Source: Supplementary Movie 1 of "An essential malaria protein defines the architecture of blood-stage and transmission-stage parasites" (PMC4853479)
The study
The authors examine a previously uncharacterized protein, PfMOP (PF3D7_0917000), in the human malaria parasite Plasmodium falciparum. In the 3D7-PfMOP-DD line the protein is fused to a destabilization domain: it is stable when the ligand Shield-1 (Shld1) is present and degraded when it is absent. They ask what the protein does during replication in red blood cells, where a multinucleated schizont produces daughter parasites (merozoites).

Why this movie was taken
It is the control condition, late-stage parasites cultured with 0.25 µM Shld1, for comparison with a companion movie without Shld1. Synchronized parasitized erythrocytes were attached to a concanavalin A-coated dish and filmed live at 37 °C with a 60x objective. Single panel, brightfield, no fluorescent marker; greyscale shows only transmitted-light contrast. Raw images were taken every 1–5 s; the printed clock runs from 00 to 60 sec. Scale bar 5 µm.

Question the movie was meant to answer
How does a late schizont with PfMOP stabilized behave around egress, over what time, and what happens to its daughter parasites?

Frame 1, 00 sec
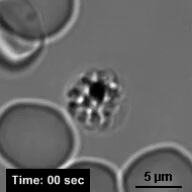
This is a red blood cell at the end of its use by *P. falciparum*: a late schizont whose many daughter nuclei have been, or are being, packaged into separate merozoites. These surround the digestive vacuole, where haem from digested haemoglobin is stored as haemozoin, the dense, light-absorbing mass near the centre. Two membranes normally confine the brood, the parasitophorous vacuole membrane and the host cell membrane. In other work, a kinase and protease cascade (PKG, SUB1, then SERA6) breaks the vacuole first, and the host membrane within seconds to minutes, freeing merozoites to invade new cells. With Shld1 present, PfMOP is stable, so this cell tests whether segmentation and egress proceed to dispersed, separate daughters.

Here the parasite looks fully or nearly segmented: rounded, roughly micrometre-sized units with refractile gaps between them are packed around the haemozoin. The host cell still encloses them, as a thin rim stands off from the cluster on one side. That rim is far fainter than the edges of the neighbouring uninfected cells, and the space within it matches the medium, so little haemoglobin remains, through digestion or perhaps early membrane leakage. Egress is probably imminent, but no merozoite is yet free. Brightfield cannot resolve the vacuole membrane or show whether each daughter has fully pinched off.

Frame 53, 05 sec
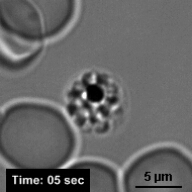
The brood is loosening inside a host cell that still holds it. Over about five seconds the daughters shift against one another, and several on the side where the host rim stood off move outward into that empty space, so the cluster now nearly fills the faint rim. Such movement fits a parasitophorous vacuole membrane that has already opened. In other work merozoites become suddenly more mobile when it ruptures (PMC6030552), the host membrane turns leaky straight afterwards (PMC10325081), and that leak precedes egress by only about 1-10 sec (PMC3564835). Here the daughters rearrange at a steady pace from the first images, with no sudden onset, inside a rim that already enclosed medium-like space, so the vacuole may have opened before filming began. Individual merozoites look rounder and more distinct, suggesting that segmentation is largely complete with PfMOP stabilized, although fine connections would be invisible.

The haemozoin mass looks less angular, probably because the digestive vacuole, now part of the residual body, is no longer squeezed between packed daughters; rotation could contribute. Vacuole rupture remains an inference, since rearrangement within an intact vacuole could look similar. No merozoite has escaped, so the host membrane appears to be the remaining barrier.

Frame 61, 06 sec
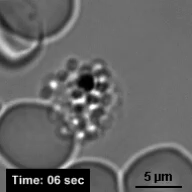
The host red cell membrane has now given way and the merozoites are bursting out, all within about one clock second after the slower loosening. The brood expands from roughly 6 to nearly 9 µm across, and several daughters travel 2-3 µm past the former rim, most clearly on the side facing the neighbouring uninfected cell, where they now overlie its edge. So coherent a spread is faster than diffusion would readily give. It probably comes from stored pressure and membrane tension: in other work, once the host cytoskeleton is weakened, a pore opens and the membrane curls outward, pushing merozoites away. The opening itself is not resolved here, but a faint edge persisting on the opposite side may be remaining membrane.

The haemozoin-containing residual body shifts about 1.4 µm with the brood. Outer merozoites appear as separate round bodies, supporting completed segmentation with PfMOP stabilized; inner ones still cluster. Overlap with the neighbour is not yet evidence of attachment or invasion.

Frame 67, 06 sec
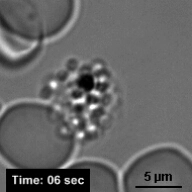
The brood has not visibly changed: every merozoite, the haemozoin-containing residual body and the faint edge on the far side of the cluster keep the same positions, and the clock still reads 06 sec. This is probably one raw exposure held during playback, since images were taken only every 1–5 s and freely suspended micrometre-sized bodies should jitter. The stillness is therefore not evidence that the merozoites have paused or remain tethered to one another. Nor does it show whether the inner, still-clustered daughters will separate, or whether those overlying the neighbouring red cell have attached to it.

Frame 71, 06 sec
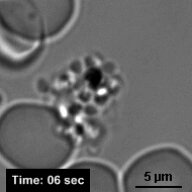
The freed merozoites keep spreading, and the inner ones are now separating too. The brood lengthens from about 9 to nearly 11 µm, and several daughters below the haemozoin have become distinct bodies with clear gaps between them. One outer merozoite now stands apart beside the neighbouring red cell. This strengthens the case for completed segmentation with PfMOP stabilized, although thin connections would be invisible. The advance is smaller than in the initial burst, as expected once the driving pressure and membrane tension are mostly spent and drag dominates.

The residual body moves about 1 µm away from the neighbouring cell, and its haemozoin looks teardrop-shaped, probably through rotation or an overlapping merozoite.

The neighbouring cell now appears indented where merozoites press against it. Expelled daughters may simply be pushing on its soft membrane. In other work attached merozoites also deform red cells before invasion, but attachment is not shown here. Overlap could exaggerate the dent.

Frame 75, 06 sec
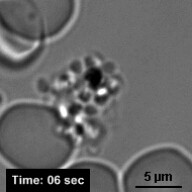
The parasites and their neighbours show no new biological change here: the merozoites, the haemozoin in the residual body and the indented edge of the adjacent red cell all keep the same shapes and positions, and the clock stays at 06 sec. As before, this is most likely one exposure held during playback, because freed micrometre-sized merozoites should at least jitter.

The held image therefore cannot show whether dispersal has slowed, whether thin connections still join the daughters, or whether the neighbour's indentation is lasting. That last point matters for the biology: a dent made by expelled merozoites pushing on the membrane should relax soon after the push ends, whereas attached merozoites could keep deforming the cell. Only later exposures can separate these possibilities.

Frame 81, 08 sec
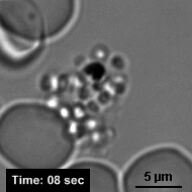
The explosive phase of egress is over, and the merozoites are now mainly separating and turning as individuals. Over about one to two seconds the brood lengthens by at most about 1 µm, and most individual daughters appear to shift by roughly 1 µm, against 2-3 µm during the burst. Those beyond the residual body now stand apart with clear medium around them, and many change between dark and bright, probably as they tumble or change height. This independent movement further supports completed segmentation with PfMOP stabilized. The haemozoin moves less than 1 µm and looks notched, probably through rotation, with no merozoite obviously attached to it.

The neighbouring red cell's dent has shrunk by about half, but its edge is still hollowed around three merozoites that lie against it. Partial recovery fits a passive push by expelled merozoites, with the elastic membrane recoiling as they spread. Merozoites still lining this edge may be holding part of it in; attachment and invasion remain unproven. The rest stay loosely grouped, perhaps held by host membrane remnants or the concanavalin A surface, or simply because diffusion is slow.

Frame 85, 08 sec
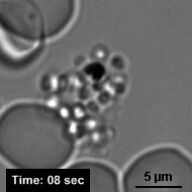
The merozoites show no new biological change: each one, the haemozoin in the residual body and the edge of the neighbouring red cell stay in place, and the clock remains at 08 sec. This is again most likely one exposure held during playback, so it does not show that the daughters have settled, stuck to the neighbour or stayed tethered to each other.

The same held image leaves the cause of the neighbour's remaining hollow open. Continued contact could hold the membrane inward there, as attached merozoites do in other work, but the merozoites may simply not have moved off yet, and the dark optical fringe around an overlapping merozoite could exaggerate the hollow. Attachment would be supported if a merozoite kept its place on the membrane, and the membrane its shape, as others drifted away.

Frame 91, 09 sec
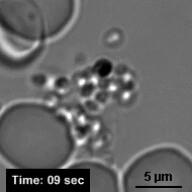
The brood is breaking into separate groups and single merozoites, so daughters keep dispersing after the explosive release. In about one second, a merozoite that probably lay beside the haemozoin ends up about 2 µm further out, alone in clear medium. This strongly indicates that this daughter is no longer tethered to the residual body or its siblings, and supports completed segmentation with PfMOP stabilized. Brownian motion could account for much of its movement, perhaps helped by lingering flow or rebounding membrane.

Gaps also open between the central cluster and daughters on either side of it, while the brood widens from about 9.5 to 11 µm. The central merozoites barely move apart, perhaps held by adhesion or host membrane remnants. The haemozoin shifts about 1 µm and looks rounded again, consistent with rotation or lost overlap.

The neighbouring red cell's local notch has smoothed out as its merozoites rearrange. This weakens the case for stable attachment there and favours passive indentation with elastic recoil. Other merozoites still line its edge, but none has visibly entered.

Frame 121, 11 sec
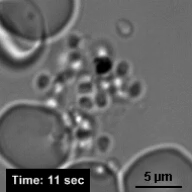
The merozoites are now spreading as independent cells, and some have reached the surfaces of neighbouring red cells. Over about two seconds the outermost one drifts another 1.6 µm or so, others spread toward the red cell on the far side of the brood, and several oval, merozoite-sized bodies stand separately in clear medium. That adds support for completed segmentation with PfMOP stabilized. The haemozoin moves only about 0.3 µm, as expected if the residual body has been left behind, perhaps stuck to the dish. Beside it, three central daughters stay close together while rearranging, so adhesion or a fine connection there remains possible.

At 10 sec, several merozoites lie within the adjacent cell's outline; a second later they have faded or shifted toward its edge, while another overlies the cell below. They are probably passing over or under these cells, or touching them. In other work, invasion takes roughly ten seconds or more after attachment, so this brief overlap is not evidence of entry. The contrast along the adjacent cell's edge may mark renewed contact, but overlap hides the membrane.

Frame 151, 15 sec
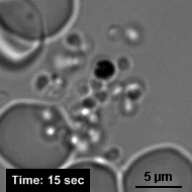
Dispersal continues one merozoite at a time, while the neighbouring red cell is pushed about and springs back. A daughter that lay against the haemozoin comes away and joins the outermost one, 2-3 µm or so from the residual body. This second departure, with the haemozoin shifting only about 0.4 µm, again argues against a general tether and supports completed segmentation with PfMOP stabilized. Elsewhere one merozoite scarcely moves, perhaps held by concanavalin A on the dish. A small group below the haemozoin stays in contact but changes its arrangement, so loose adhesion seems likelier than a rigid unsplit mass, though fine connections cannot be excluded.

The adjacent cell's edge becomes wavy around 13 sec, where merozoites crowd it, then looks smooth and flattened by 15 sec. Brief contact deformation fits, but overlap may exaggerate it. Two merozoites now appear within this cell's outline, probably above or below it; no entry is visible.

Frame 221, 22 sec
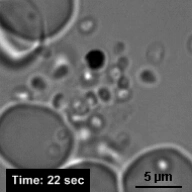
The merozoites have largely sorted into single cells, so the clump beside the residual body now looks loosely held rather than undivided. Its daughters exchange neighbours from second to second, then, between 19 and 22 sec, two move clear of the haemozoin. The haemozoin itself shifts about 1.5 µm the other way, so my suggestion that the residual body was stuck to the dish now looks wrong. This further supports completed segmentation with PfMOP stabilized. The outer daughters drift farthest, the leading one probably about 6 µm to the edge of view, likely by Brownian motion plus some residual flow. Many appear oval and alternate between dark and bright, consistent with tumbling, slightly elongated cells.

The neighbouring red cell rounds up again as merozoites leave its edge, favouring passive, elastic deformation. The two merozoites that lay within its outline at 15-16 sec now part company. One wanders across the cell until 19 sec and reappears at its upper edge, so it was passing above or below. The other probably becomes the lower of two faint ring-like bodies: at 17 sec a ring replaces its bright image within about 1 µm, and it then settles beside a second faint body that already lay near the rim. Both stay close to these places through 22 sec. They are therefore probably merozoites of this brood, lodged on or under the cell; no pit or entry is seen.

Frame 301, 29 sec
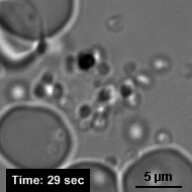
The merozoites continue to spread as individuals by repeated short encounters, with no new burst: one drifts about 3 µm farther into open medium and others approach or leave the edge of view. On the near side of the adjacent red cell, three daughters that were clearly apart around 27 sec gather around a fourth by 29 sec. Such groups can therefore form by collision or weak adhesion, so clustering need not mean incomplete segmentation. The haemozoin shifts about 1 µm, and a small refractile body stays beside it but changes side, perhaps a clinging merozoite swinging round as the residual body turns, or one merozoite replacing another.

Merozoites touch the adjacent cell's rim and leave without a lasting dent, and the one overlying another red cell also moves off it. Within the adjacent cell's outline, however, the two faint ring-like bodies hardly move while free merozoites wander micrometres. They may be adhered to the cell or trapped beneath it, so simple passage, suggested earlier, now seems less likely for these two; entry is still not shown.

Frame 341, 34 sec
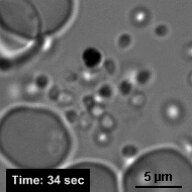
The merozoites are still mixing and spreading as single cells, and the clusters they form keep dissolving. The four that had gathered near the red cell containing the ring-like bodies break up by about 30 sec, regroup into a loose row by 32 sec, then rearrange again. That supports weak, reversible contact rather than incomplete segmentation. The group below the residual body also opens out, leaving roughly two dozen separable bodies in view. This fits the 16-32 daughters typical of a schizont, although overlap and height make the count approximate. The haemozoin shifts only about 0.7 µm as merozoites exchange around it, and at least three daughters now occupy the open medium beyond it.

One or two merozoites stay close to another red cell's rim from about 30 to 34 sec, shifting along it without denting it, so any adhesion there is probably weak. The ring-like bodies fade but barely move, which fits adhesion or trapping of merozoites against that cell; no entry is visible. That cell's edge facing the brood has by now drawn in about 0.4 µm from its starting position, while the lower neighbour's edge has not. A small shift or slow shape change of the whole cell would explain this better than pressure from any single merozoite.

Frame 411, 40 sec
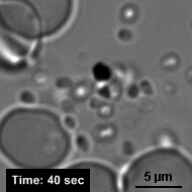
The merozoites are now in the search phase: they are separate from their siblings, and some stay at red cell surfaces for several seconds. The strongest interaction is where two other red cells overlap. A merozoite sits at the rim of the lower of these cells from about 35-36 sec, and at 40 sec that rim is suddenly notched and drawn inward at its position. Adhesion followed by deformation would look like this; in other work strong deformation within about ten seconds of contact often precedes invasion (PMC4344246). The red cell could instead have tilted by itself, and no entry is seen.

Against the cell containing the ring-like bodies, one daughter keeps within about 1 µm of the same stretch of rim while others wander farther. Its outline turns from round to tapered, as expected for a pear-shaped cell. Weak adhesion is plausible, though slow diffusion beside a surface could also hold it there. Another merozoite stays on a different cell's rim from about 37 sec without denting it.

Sibling contacts remain reversible: three daughters line up near 38 sec, then rearrange within a second. The haemozoin moves over 1 µm back toward the remaining daughters between 39 and 40 sec, so renewed crowding there reflects re-encounter rather than failed separation.

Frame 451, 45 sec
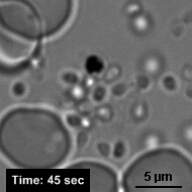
The last knot of merozoites beside the residual body is coming apart, adding to the evidence for completed segmentation with PfMOP stabilized. The haemozoin first moves about 1 µm toward this group. From 43 sec it then moves nearly 2 µm away, and the daughters it leaves behind open into separate ovals, one clearly outlined in medium, although one bright body stays near it. To one side, three merozoites line up at 43 sec, then part.

Most red cell contacts remain transient. One daughter leaves the upper rim of the cell with the ring-like bodies by 42 sec; others stay beside it without denting it. On the red cell occupied since 37 sec, the merozoite slides over 1 µm and a second appears at 44 sec, so this may be turnover rather than one lasting attachment.

The exception is the notched rim where two red cells overlap. The merozoite stays at the notch at 42 sec and then hardly moves until 45 sec, while the notch eases into a sharp corner with the merozoite at its tip. The membrane has not returned to its earlier smooth curve, so contact and deformation have now lasted together for about five seconds. This favours adhesion over a chance collision, although a tilt of the red cell that traps the merozoite in a fold is also possible. No entry is visible.

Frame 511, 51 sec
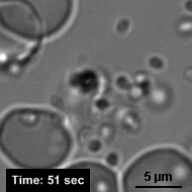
The residual body is drifting back among the remaining merozoites while others keep exploring nearby red cells. The haemozoin moves about 2 µm and, from 48 sec, becomes broader with a pale centre, probably because it changes height. By 51 sec it merges in outline with a merozoite that stood apart a second earlier, so this is re-encounter. A pale curved band now runs from it toward another merozoite; this could be a membrane strand, a merozoite on edge or a halo, so local tethering remains possible.

One daughter reaches the upper rim of the red cell with the ring-like bodies near 47 sec and lies within its outline by about 48 sec, then stays. Such a quick crossing, without a clear inward pit, favours passage over or under rather than invasion. Another settles in the groove between two red cells from 48 sec.

At the overlapping red cells, a merozoite is still in contact, sliding almost 2 µm along the rim between about 46 and 50 sec. The rim beside it now runs nearly straight between corners instead of bulging outward, so the deformation persists even as the contact point moves. Adhesion that slides along the membrane would fit, as would a red cell that has tilted and keeps a merozoite against its edge.

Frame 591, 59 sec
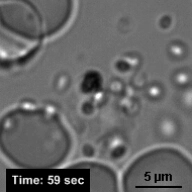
The merozoites end this minute as a dispersed brood, still meeting and parting by chance. The pale band beside the haemozoin is gone within a second, replaced by separate ovals, so a merozoite on edge or a halo now seems likelier than a membrane tether. Daughters crowd beside the residual body until about 56 sec, then open out, while the haemozoin becomes compact again and wanders less than 2 µm.

On the red cell with the ring-like bodies, a merozoite notches the upper shoulder at 53-54 sec and one lies within the outline there at 55 sec. By 56 sec the shoulder is smooth, and neither this body nor the daughter that had lain inside the upper outline remains within it: one is on the rim and one just outside. Such quick release favours passive contact and passage over or under the cell rather than entry. By 59 sec two merozoites sit on this rim, which is slightly flattened beneath them. The ring-like bodies stay put. The daughter in the groove stays until 57 sec, then appears about 1 µm out, suggesting weak retention.

At the overlapping red cells a merozoite keeps its place from about 51 to 57 sec, then fades as the rim becomes smoother. It may have left focus, detached or moved under the cell; entry would require more evidence. With PfMOP stabilized, egress is thus abrupt and most daughters separate within tens of seconds, though residual fine connections cannot be excluded.

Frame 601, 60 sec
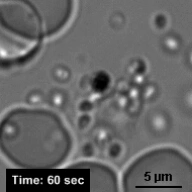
The merozoites finish as separate, freely moving cells, and the two that sat on the red cell with the ring-like bodies have come off it. Both move about 1-1.4 µm within roughly a second, opening a gap of medium, and the local contrast and distortion beneath them ease. The early adhesion I allowed for there now looks weak or absent, and passive contact fits better. Another merozoite within that cell's outline shifts by about 0.6 µm, so it may lie above or below; entry is not shown. The ring-like bodies remain in place, as expected for merozoites lodged on or under this cell, though faint enough that entry cannot be ruled out. At the overlapping red cells the rim is a smooth curve again and no distinct merozoite is visible on its notched stretch, so that long contact ends without showing its outcome.

The haemozoin moves about 1 µm and becomes rounder, uncovering a faint oval where it had been, so its lumpy shape was probably an overlapping merozoite. Two touching daughters near the lower cells separate to about 2 µm, while others gather into a loose group of distinct ovals. With PfMOP stabilized, this supports completed segmentation, although a thin dark streak near the residual body could be an optical fringe or a fine remnant.

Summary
A late schizont holds its daughters inside two membranes until they can infect new cells; in other work a PKG-SUB1-SERA6 cascade breaks the vacuole membrane, then the red cell membrane. At 00 sec, near-segmented merozoites surround the haemozoin inside a faint host rim. By 05 sec they have loosened and partly filled that rim, probably because the vacuole has opened, perhaps before filming began. Within about a second, at 06 sec, the host membrane fails and merozoites spread to roughly 9, then 11 µm, probably driven by pressure and membrane tension, denting the neighbouring red cell. The dent is about half relaxed at 08 sec and nearly gone at 09 sec. From then merozoites leave the cluster singly, turning and drifting, probably by Brownian motion and residual flow. By 34 sec roughly two dozen separable bodies are visible. They meet and part until 60 sec. Most red cell contacts are brief, but at one red cell merozoite contact lasts from about 35 to 57 sec, with its rim notched at 40 sec and still misshapen for many seconds. No entry is seen. The haemozoin-containing residual body wanders with little net displacement.

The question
With PfMOP stabilized, this schizont ruptures abruptly at about 06 sec. Most of its daughters come apart as distinct, independently moving merozoites over the next 5-30 seconds. The 00-06 sec frames show containment, loosening and rupture; those at 09, 11, 22 and 40 sec show separation; the 60 sec frame shows the dispersed outcome. In the companion movie without Shld1, merozoites emerge more gradually from about 17 sec, only some drift free, and a tight rosette still surrounds the haemozoin at 60 sec. That contrast agrees with published accounts that PfMOP knockdown leaves merozoites unable to separate from the residual body although egress occurs (PMC8092294). The movie answers the question clearly for this one cell's egress and dispersal, but only partly for segmentation, because brightfield cannot resolve the vacuole membrane or fine connections. It does not show invasion, and one schizont per condition cannot measure how often each outcome occurs.

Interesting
First, two faint ring-like bodies stay nearly fixed within the neighbouring red cell's outline from about 19 to 60 sec. They are absent at 00 sec, and the lower one appears at 17 sec where a merozoite had just lain, so they are probably merozoites of this brood. Whether they lie under, on or inside the cell is unknown; they settle within seconds, faster than the 20 sec or so that invasion usually takes (PMC4344246). Fluorescent merozoites, a membrane dye and z-stacks would tell.

Second, the host cell already has little contrast at 00 sec, before rupture. Haemoglobin may have been digested or leaked through an early membrane pore. Low contrast is certain, its cause is not. Earlier filming with a cytosolic tracer, with and without a SERA6-pathway block, could separate these.

Third, the notched rim at the overlapping red cells is the most invasion-like contact. It could be adhesion with parasite-driven deformation, or a red cell that tilted and trapped a merozoite. The deformation is clear, its cause uncertain. Calcium imaging at the contact, and the same contacts with an actin inhibitor, would test it.

